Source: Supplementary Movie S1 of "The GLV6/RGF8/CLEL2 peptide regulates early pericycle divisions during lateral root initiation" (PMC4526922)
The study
The authors ask what the small secreted peptide GLV6 does in Arabidopsis thaliana at the start of lateral root formation, using overexpression, silencing, synthetic peptides and live imaging.

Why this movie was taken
It shows early primordium formation in the GATA23pro:NLS-GFP-GUS line, apparently without peptide (the file caption does not say so). Four-day-old seedlings were bent by hand between the elongation and maturation zones to induce a lateral root, then imaged by confocal microscopy every 5 min for 14-16 h. Green is nuclear GFP driven by the GATA23 promoter, which marks lateral root founder cells (pericycle cells); cell walls are not labelled. Single panel. Printed text names the stages and white arrowheads were added by the authors. The printed clock is h:min after the first image, itself about 30 min after bending; usable frames run from 01:10 to 16:25. No scale bar is visible in the frames shown.

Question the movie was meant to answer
How do the labelled nuclei move and divide after bending, when, and in which orientations?

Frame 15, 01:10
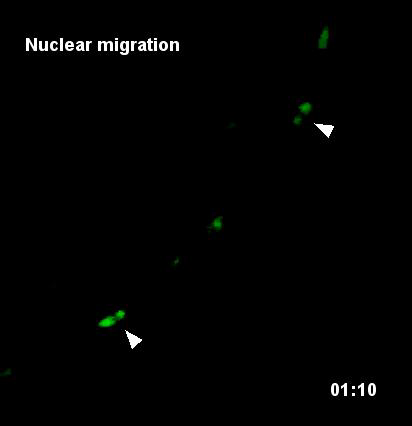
This is a curved strip of young Arabidopsis root in which pericycle cells, the layer around the vascular cylinder, are being recruited to build a lateral root. Other work finds that bending places lateral roots on the convex side, probably through a local build-up of auxin (PMC4762386). Auxin signalling through IAA28 and its ARF partners switches on GATA23, a transcription factor that helps specify founder cells (PMC8227676). Typically, nuclei of two end-to-end founder cells move toward their shared wall, and each cell divides anticlinally and asymmetrically, giving short central and longer flanking daughters. Later periclinal divisions add layers. GLV6 is being studied for its role in these first steps, and this apparently untreated root should supply the normal timing and geometry.

About 1 h 40 min after bending, the GATA23 promoter is already active, unevenly, in a sparse row of cells whose nuclei follow the root's axis. Some nuclei are spindle-shaped along that axis, as is common in long, narrow cells. The two arrowed sites, far apart, each hold a larger nuclear signal beside a smaller one, with dimmer nuclei between them. The authors label this stage nuclear migration, but one frame cannot show movement. Without walls, I can't tell whether each close pair belongs to abutting cells, neighbouring files or a recent division. No mitotic figure is evident.

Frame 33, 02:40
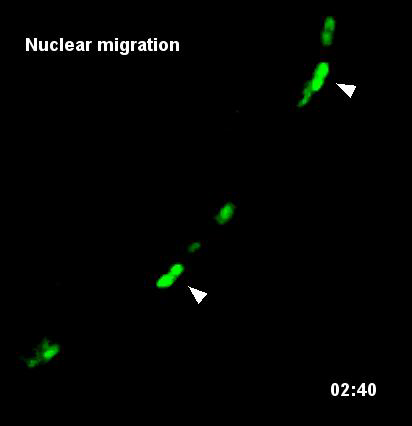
The founder cells are moving their nuclei along the root axis, but these two have not yet met. The arrowed nuclear groups draw closer mainly between 01:25 and 01:40, when their separation falls by over a quarter. The shootward/rootward direction can't be assigned here, but the lower group then largely keeps its new place beside the middle nuclei while the upper one backs away. By 02:25 this retreat has undone roughly three quarters of the gain, so at 02:40 the two are only about a tenth closer than at 01:10: the first approach is largely temporary. Changing spacing between nuclei argues against simple drift of the root, though tilt or refocusing could contribute. Movement is probably driven by the cytoskeleton, positioning each nucleus before an asymmetric division.

GATA23 reporter signal also strengthens in both groups and some neighbours, consistent with rising promoter activity and GFP accumulation, although focal depth affects brightness.

I earlier treated each close pair as possibly two nuclei; the parts travel together and merge, and the lower shows a dark centre at 02:25, so each may be one elongated nucleus around a nucleolus. No division is evident.

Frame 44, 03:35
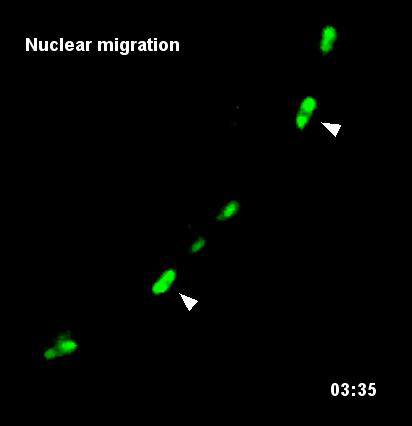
The upper founder cell is now doing most of the nuclear positioning. Its arrowed nucleus gains little net ground until about 03:15, then travels along the root axis toward its partner. Over the next 20 minutes the separation shrinks by roughly 15%, and the gap to the neighbouring nucleus behind it widens. That neighbour and the middle nuclei hold their places far better, so this is mainly movement within the cell, not root drift. The lower nucleus shifts only slightly, about as much as the middle nuclei. Stop-and-go travel would fit cytoskeletal pulling, though neither actin nor microtubules are labelled.

Both arrowed nuclei probably remain in interphase: NLS-GFP stays concentrated in them, with no lasting dispersal suggesting envelope breakdown. The lower nucleus's two lobes become one rod, supporting the single-nucleus reading. The upper one's dim central band travels with it and is probably a nucleolus, but two abutting nuclei remain possible. The dim nuclei between the partners may belong to adjacent pericycle files.

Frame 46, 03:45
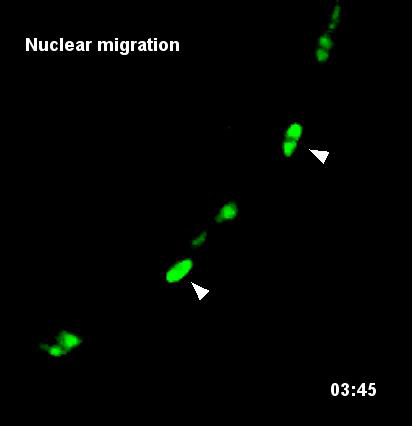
Both founder cells are now bringing their nuclei toward each other, where earlier the upper one did most of the work. The separation falls by about a fifth in 10 minutes, in two similar five-minute steps. This is faster than in the preceding 20 minutes, and the upper nucleus covers roughly 60% of it. The middle nuclei move far less, so whole-root drift can't explain the convergence. Sustained opposite movements fit each cell polarising its cytoskeleton toward a common target, presumably their shared end wall, although neither is labelled.

Neither nucleus visibly divides. The upper one briefly pinches at its dim band, but its two lobes stay equally far apart and then look joined again, unlike separating anaphase chromosomes. Deformation around a nucleolus is likely. The lower nucleus becomes a fuller oval, perhaps by rounding or turning.

Behind the upper partner, the neighbouring nucleus dims and appears beaded, with a thin trailing strand. It may be stretching, or another nucleus may be entering focus.

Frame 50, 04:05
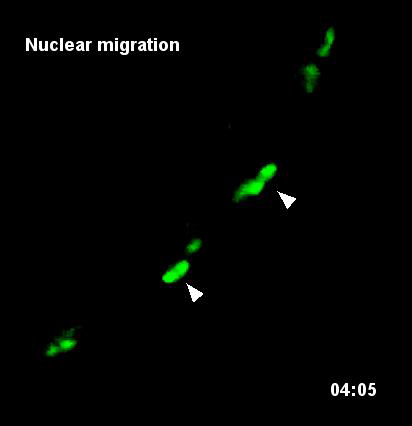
The upper founder cell is again doing almost all the positioning: its nucleus keeps travelling toward the partner, closing the separation by about a fifth by 04:00, while the lower nucleus barely moves. The lower one may have reached its end of the cell, but without walls that is a guess. The nuclei behind the upper partner shift the same way by a smaller amount, so part of this travel could be tissue shift or tilt, or coordinated migration in several founder cells.

The larger middle nucleus now moves too, in the opposite direction, until its signal overlaps the upper arrowed nucleus at 04:05. Opposed movement argues against uniform drift, and means the middle nuclei are not the fixed references I assumed. The two nuclei could lie in adjacent pericycle files or meet at a shared wall; passing each other would favour separate files.

The lengthened upper signal is therefore probably overlap rather than division. The nuclear reporter remains concentrated, with no sign of mitosis.

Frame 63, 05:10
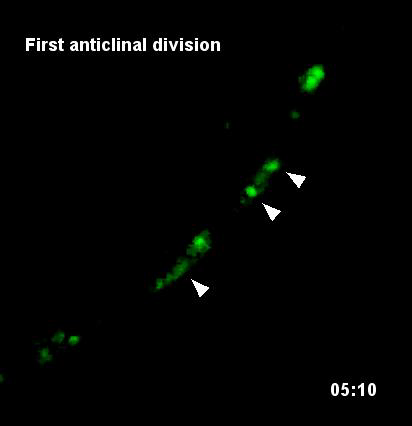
Both founder cells stop migrating and enter mitosis, the upper one first. Their nuclei hold nearly constant spacing until 04:40, so positioning ends at least half an hour before division. By 04:50 the upper arrowed nucleus has lost its compact NLS-GFP, leaving a faint streak along the cell. This fits nuclear envelope breakdown releasing the reporter into the cytoplasm. The overlapping nucleus beside it stays bright at that time, confirming two nuclei there.

The lower founder follows by 05:00, about 10 minutes later, so the partners are not strictly synchronous. Mitosis is probably not confined to them: beyond the lower founder, the next nuclear signal along the row also collapses at 04:50, recovers in part at 04:55, perhaps from a second nucleus there, then stays diffuse until small spots emerge at 05:10. By then the upper site has two compact signals joined by haze, probably daughter nuclei re-importing GFP; the lower signal is still dispersed. The upper pair lies along the root axis, as expected for an anticlinal division, whose new wall would cross that axis. No wall is visible, and the overlapping nucleus, which also disappeared by 05:00, could contribute to one spot. Daughter-cell asymmetry cannot be judged.

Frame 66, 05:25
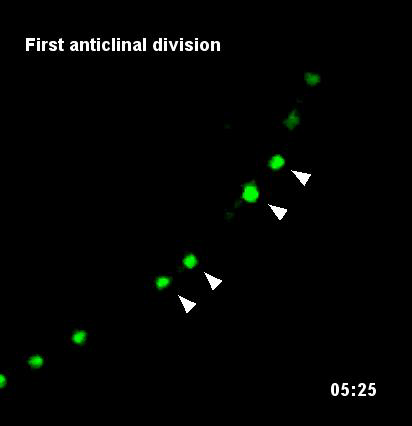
Both founder cells have now completed nuclear division, and each leaves two daughter nuclei aligned with the root axis. The lower founder's dispersed reporter resolves by 05:20 into two nuclei joined by a thin haze. By 05:25 they are compact, round and about a sixth farther apart. This fits re-formed nuclear envelopes re-importing NLS-GFP. Each founder takes about 20 minutes from reporter loss to paired nuclei, so the lower one keeps its 10-minute lag. The upper daughters separate by over a quarter, mostly by 05:15, and the haze between them clears, supporting a true pair. The phragmoplast is probably building the new wall between each pair, across the axis, but the wall and the daughter-cell sizes remain unseen.

The cell beyond the lower founder divides in step with the upper founder: its small spots become two compact nuclei by 05:15, which move apart along the axis. Several cells of this row thus probably enter mitosis within about 10 minutes. The nucleus beside the lower founder becomes diffuse and is gone by 05:25, either entering mitosis or leaving focus.

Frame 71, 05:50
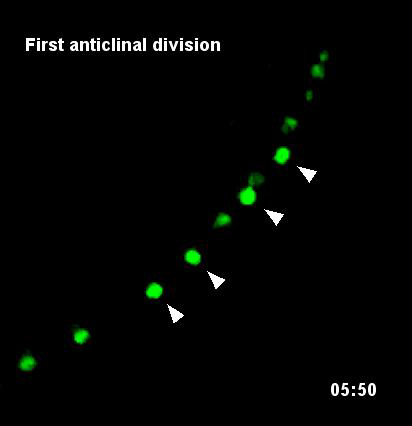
Both founder cells have finished mitosis, and their daughter nuclei are now moving apart into the new cells. Between 05:25 and 05:50 the upper pair's spacing grows by about a third, levelling off near 05:40. The lower pair's grows by about half, fastest in the first five minutes, and is still rising. The daughters also enlarge, as expected when chromatin decondenses and nuclei import protein in early G1. In both pairs the outer nucleus travels two to three times farther than the inner one. This hints at short central and longer flanking daughters, but without walls asymmetry remains unproven. Separation is probably cytoskeletal and accompanies cytokinesis.

Two dim nuclei emerge along the axis on either side of the upper inner daughter. They are probably daughters of the overlapping middle nucleus lost by 05:00, which would make it a separate dividing cell, perhaps in an adjacent pericycle file, rather than part of the upper pair; refocusing is possible. The nuclei beyond the lower founder also spread apart, supporting the division suspected there.

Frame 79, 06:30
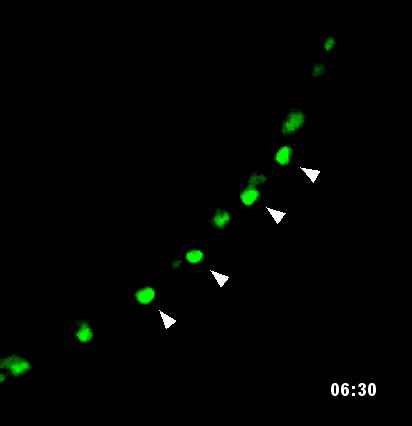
The daughter cells are now in interphase, and only the lower founder's outer daughter is still repositioning its nucleus. The upper pair's spacing stays constant, as does the distance between the two inner nuclei, so these three have settled. The lower outer nucleus moves on in two bouts, before 06:05 and between 06:15 and 06:25, widening its pair's spacing by just over a fifth. This fits a nucleus centring itself in a long flanking daughter while the inner nuclei sit in short central cells, though no wall confirms it. All four keep concentrated NLS-GFP, with no second mitosis.

The row beyond them remains active. Past the upper outer daughter, a small nucleus approaches its dim neighbour steadily until their signals merge by 06:30, either another founder pair migrating or nuclei overlapping in different files. The presumed daughters flanking the upper inner nucleus hold their places, supporting their being real nuclei rather than a passing focus change. A faint spot appears beside the lower inner daughter from 06:25, perhaps a nucleus in an adjacent file.

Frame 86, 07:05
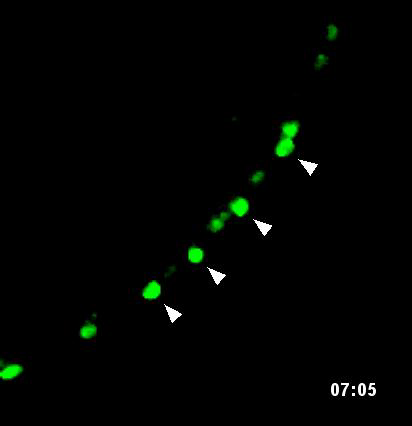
The upper founder's daughters are repositioning their nuclei again, so my reading that these had settled was premature. Their spacing holds until about 06:50, then widens by roughly 40% by 07:05. The inner nucleus covers nearly two thirds of this, bringing the two inner nuclei about a fifth closer. The middle nucleus between the upper daughters stays nearly still, which argues against root drift. All four nuclei keep concentrated NLS-GFP, so this is probably interphase migration along the cytoskeleton, perhaps toward the wall between the two founders, where the next division would keep central cells short.

The lower outer nucleus instead moves back inward by 06:40, shortening its pair's spacing by about a tenth, so my idea that it was simply centring is less secure.

Beyond the upper pair, the merged signal resolves into one compact nucleus and closes on the upper outer daughter from 06:40 until they touch. They may be meeting across a shared end wall or overlapping in adjacent files.

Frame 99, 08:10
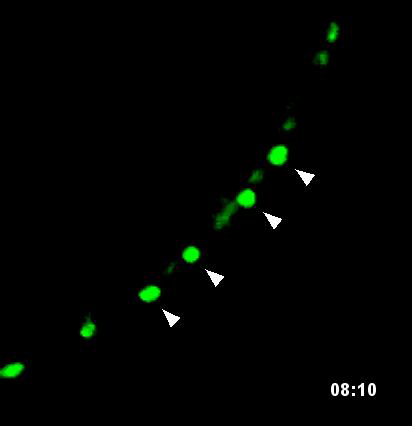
The upper founder's daughters reverse course: their nuclei move back toward each other, presumably toward the new wall between them. Spacing changes little until about 07:25, shrinks steadily to 08:00, then levels off almost 30% shorter, cancelling the earlier widening. Both nuclei contribute about equally, around a dim middle nucleus that barely moves, and the lower pair keeps its spacing, so root drift is a poor explanation. The inner nucleus's excursion toward the lower founder was therefore temporary, weakening my suggestion that it was positioning for a central division. Interphase nuclei probably remain mobile on the cytoskeleton, as is common in plant cells.

All four keep compact NLS-GFP, so none has divided again almost three hours after the first mitoses.

The nucleus touching the upper outer daughter fades to a streak, then reappears farther off as a dim spot. Their separation confirms distinct nuclei. No bright daughter pair appears, so loss of focus or retreat is likelier than mitosis, although overlap could hide one daughter.

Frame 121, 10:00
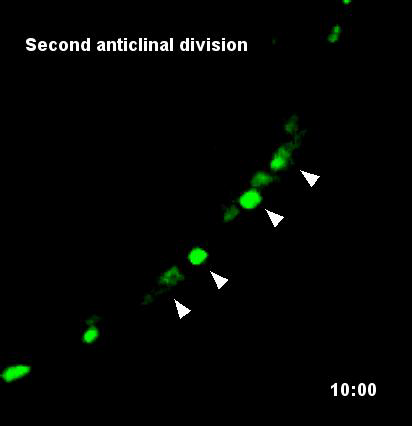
The outer daughters of both founder cells now enter a second mitosis, about five hours after the first, while the inner daughters stay in interphase. Until 09:40 all four nuclei hold their places and stay compact, with the outer ones somewhat larger, as expected if DNA replication or a larger cell had enlarged them. By 10:00 both outer nuclei have given way to patchy NLS-GFP drawn out along the root axis, though the upper one keeps a bright core, either incompletely dispersed reporter or an overlapping nucleus. Their inner sisters remain bright and round, so envelope breakdown explains this better than lost focus or bleaching.

The outer cells are now nearly in step, but whether these hazes precede or follow chromosome separation is unclear. The authors call the division anticlinal; the axial spread fits, but no new daughter pair is resolved yet. In other work, a primordium can hold up to ten small cells in its single layer at stage I (PMC6387363), so further anticlinal divisions at this point are expected. My earlier suggestion that the next division would be in the inner cells looks wrong.

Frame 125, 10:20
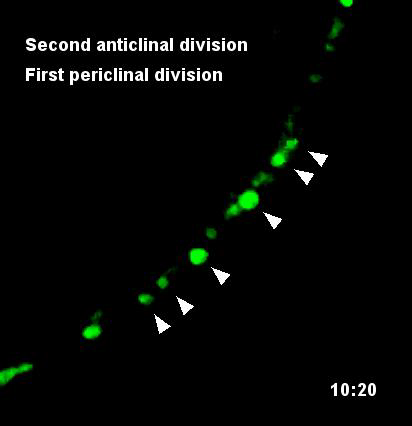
The outer daughter cells finish their second mitosis almost together, each producing two nuclei that lie along the root axis. Their NLS-GFP stays diffuse through 10:15, around a persistent bright core in the upper cell, then by 10:20 gathers into two compact signals at each site. This fits new nuclear envelopes forming and re-importing the reporter at least 20 minutes after it dispersed, much like the first round, but without the earlier 10-minute lag between the partners. The axial pairs support the authors' anticlinal reading: the new walls should cross the axis and add short cells to a single layer, though no wall is visible. The lower pair is the cleaner case, because one upper nucleus forms where the core already lay. The dimmer new nuclei are small, as expected just after division.

The inner daughters stay bright, round and undivided. The newly printed periclinal label therefore isn't yet matched by a pair stacked across the axis, and probably anticipates their division.

A dim nucleus brightens steadily between the two inner daughters. It could be in a neighbouring file, either newly divided or moving into focus.

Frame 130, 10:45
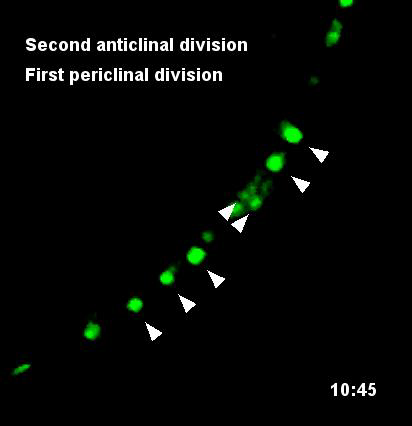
The upper inner daughter now enters mitosis, about 25 minutes behind its outer sister, while the lower inner daughter stays in interphase. By 10:25 its bright, round NLS-GFP has dispersed into a broad haze about three nuclear diameters long, as expected if envelope breakdown fills the cytoplasm with reporter. That haze probably outlines a short central cell, the first direct hint of its size.

By 10:45 two compact spots emerge, offset obliquely, partly across the root axis. This is compatible with the authors' periclinal reading, in which the new wall would run parallel to the root surface and start a second layer. However, one spot lies where the dim neighbouring nucleus was and stayed compact throughout, so it may not be a daughter. No wall or depth information resolves this.

The outer cells' new nuclei brighten, round up and move about 70% farther apart along the axis, supporting two completed anticlinal divisions and early G1 reporter re-import.

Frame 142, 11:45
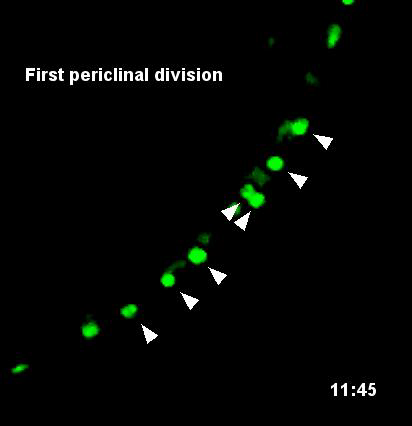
The upper inner daughter completes its division across the root axis, starting a second layer in the primordium. By 10:55 its dispersed reporter has gathered into two bright, compact nuclei, side by side almost exactly perpendicular to the axis. As the root bends in the image plane, this probably is the radial direction, supporting the authors' periclinal reading: an inner and an outer cell, though no wall is visible. The sisters stay touching, as expected if the new cells are shallow.

The dim neighbour persists beside them, so the spot I suspected at 10:45 was not a daughter. Another dim nucleus remains where the haze extended, so that haze may have overstated the central cell's length.

The outer pairs keep spreading, mainly until 11:15, by about a third in the upper and a fifth in the lower. Their outermost nuclei do most of the moving, fitting longer flanking cells. The lower inner daughter is still undivided an hour later, so the central cells are not synchronous.

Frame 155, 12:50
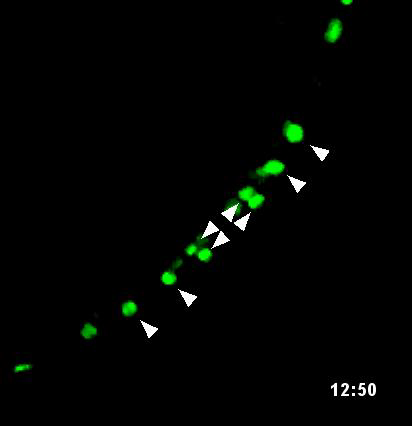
The lower inner daughter now divides across the root axis too, extending the second layer to both central cells. Its nucleus is still compact at 12:05, but by 12:10 its NLS-GFP has dispersed, fitting envelope breakdown. Two nuclei appear by 12:40, about half an hour later, and separate slightly more by 12:50. Their line runs steeply across the axis, though more obliquely than in the upper pair, so a periclinal wall is likely but unseen. The dim neighbour persists separately, so it isn't a daughter. The sister on the convex side, probably the outer cell, is larger and brighter, though focal depth could explain that.

This division follows the upper cell's by nearly two hours, whereas the founders began only 10 minutes apart: the central cells share an orientation but not a clock.

The upper periclinal pair stays in place and the outer cells' nuclei remain undivided. The upper outer pair draws about a tenth closer, while the lower keeps its spacing, so the flanks still probably form one layer.

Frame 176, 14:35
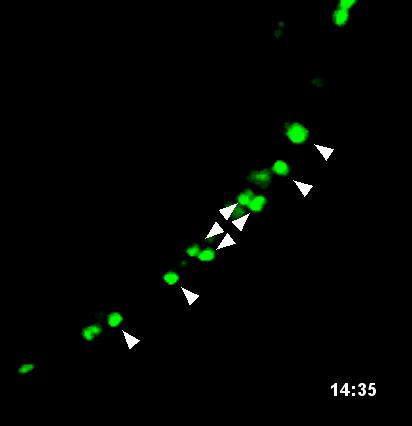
The primordium's central cells are now resting in interphase as two short layers, while the lower flanking cell keeps moving its nucleus outward. Both periclinal pairs keep compact NLS-GFP and their spacing, supporting completed divisions. In the lower pair, the convex-side sister remains the larger and brighter, so that difference isn't momentary, though depth could still explain it.

The lower outer pair widens by about 40%, in one bout before 13:25 and another between 13:40 and 14:00. Its outermost nucleus does nearly all the travelling, fitting a nucleus repositioned within a long flanking cell. It closes over 40% of the gap to the next nucleus along the row, which barely moves, so root drift is unlikely. This may position it near that neighbour for another division, but its earlier relatives also made temporary excursions. The upper outer pair stays steady.

Beyond the upper flank, a bright nucleus moves outward, stretches and touches its neighbour by 14:35, perhaps another converging pericycle pair. No nucleus clearly divides.

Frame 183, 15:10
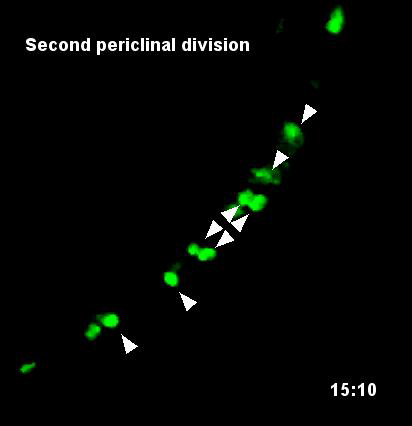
The upper founder's flank now enters its third round of mitosis, with both outer cells losing their compact nuclei together. Their NLS-GFP stays concentrated through 15:05, then within five minutes gives way to patchy haze, as envelope breakdown would release it. The adjacent periclinal pair stays bright, so lost focus is unlikely. This comes nearly five hours after these sisters formed, close to the interval before the previous round, so flank cells may be cycling roughly every five hours. A brighter patch remains at each site, but it could be a dim neighbour previously masked by, or lying beside, the dividing nucleus.

The authors call this periclinal, which would extend the second layer outward from the centre, but no new pair yet shows the orientation. The lower flank's nuclei remain compact, so the two sides, nearly synchronous at 10:00, have separated in timing. Both central pairs hold steady. Beyond the upper flank, the touching nuclei become one elongated signal, which could be overlap or one leaving the field.

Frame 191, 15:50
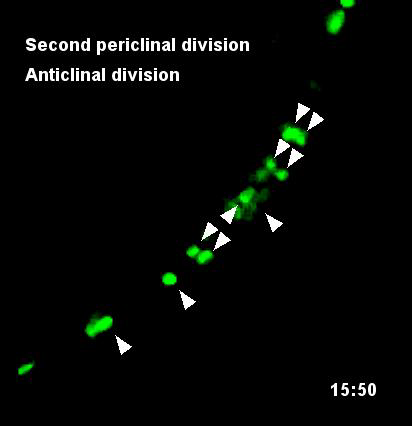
The upper flank now divides across the root axis, extending the second layer outward from the centre. In its inner cell, the dispersed NLS-GFP gathers by 15:35 into two compact nuclei lined up almost perpendicular to the axis, about 25 minutes after reporter loss, much as in earlier rounds. This supports the authors' periclinal reading, and the dim third nucleus beside them confirms the suspected neighbour. The outer cell's signal also broadens into two touching lobes across the axis, but the patch that persisted there could account for one.

By 15:50 the convex-side sister of the upper central pair, probably the outer-layer cell, has lost its compact signal to haze, while the other sister stays bright. The layers can thus divide independently. This comes about five hours after its birth, matching the flank interval. The authors call it anticlinal, but no daughters show yet.

The lower central and flank cells remain undivided. From 15:35 the outermost lower-flank nucleus moves outward until it meets its neighbour, at a shared wall or by overlap.

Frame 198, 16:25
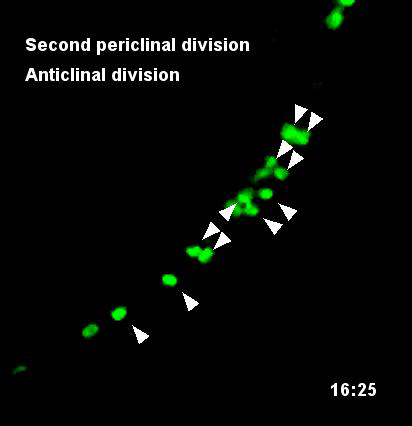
The outer-layer cell of the upper central pair completes an anticlinal division, adding cells along the second layer. Its dispersed NLS-GFP gathers by 16:15 into two compact nuclei, about 25 minutes after reporter loss. They lie along the root axis and spread apart by roughly a third by 16:25, supporting the authors' reading, though the wall is unseen. The inner-layer sister never disperses, so the layers do divide independently.

The outer cell of the upper flank now holds two fuller lobes across the axis, making its periclinal division likelier, although the persistent neighbour could still contribute.

The outermost lower-flank nucleus retreats from its neighbour, mostly by 16:00, without losing compact signal. That contact was temporary, weakening my suggestion that it was positioning for division.

The other lower cells stay in interphase. The upper founder has thus yielded probably seven cells against the lower's four: equivalent partners that began 10 minutes apart have diverged in division timing.

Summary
Bending places lateral roots on the convex side, probably through local auxin (PMC4762386), and auxin signalling drives GATA23 in pericycle cells (PMC8227676), which then move their nuclei and divide to build a primordium. Here two founder cells in the GATA23-positive row first brought their nuclei closer at 01:25-01:40, a gain mostly lost by 02:25. From 03:15 to 04:00 they roughly halved their separation, the upper one travelling much farther. After a pause they entered mitosis at 04:50 (upper) and 05:00 (lower), each leaving two nuclei along the root axis; a cell beyond the lower founder divided in step. The outer daughters divided again along the axis at 10:00-10:20. The inner daughters then divided across it, the upper at 10:25-10:55 and the lower at 12:10-12:40, starting a second layer. The upper flank followed at 15:10-15:35, clearly in one cell and probably in the other. The upper central convex-side cell divided along the axis by 16:15. By 16:25 the upper founder had given probably seven cells, the lower four. The reporter dispersed for roughly 20-30 minutes at most mitoses, consistent with nuclear envelope breakdown and re-import.

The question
The movie answers this partly: timing clearly, orientation fairly well, cell geometry not at all. Founder nuclei converge along the root axis, tentatively at 01:25-01:40 and lastingly from 03:15 to about 04:05, and stop at least half an hour before dividing. Two anticlinal rounds follow, in both founders (04:50-05:25) and then their outer daughters (10:00-10:20). Divisions across the axis come next, in the centre (10:55 and 12:40) and later the upper flank (15:35), then an anticlinal division in the new outer layer (16:15). Orientation is inferred from nuclear pairs. Without walls or depth, shared end walls, unequal daughter sizes and true periclinal planes remain unproven. One root cannot show how variable the sequence is.

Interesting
1. The partners' cycles diverge. Upper-lineage cells re-entered mitosis every 5 to 5.5 hours although orientation changed, whereas the lower inner cell took over seven and the lower flank, in step at 10:00, had not divided again after six. Auxin or GATA23 may be unequal between founders. The timing is secure, the cause a guess. Test with an auxin sensor and cell-cycle markers across many roots.

2. Interphase nuclei wander. The upper daughters spread by about 40% (06:50-07:05), then returned by 08:00, with no division for two hours. Nuclei may search for a position or be passively carried. I am fairly sure of the movement, since the dim nucleus between them stayed still. Test with membrane and microtubule or actin markers, plus brief drug treatment.

3. The layers separate in timing. The convex-side central sister divided at 15:50-16:15 while its partner rested, so a layer identity may arise within five hours. This is one case, so confidence is low. Test with three-dimensional wall imaging and layer-specific reporters.

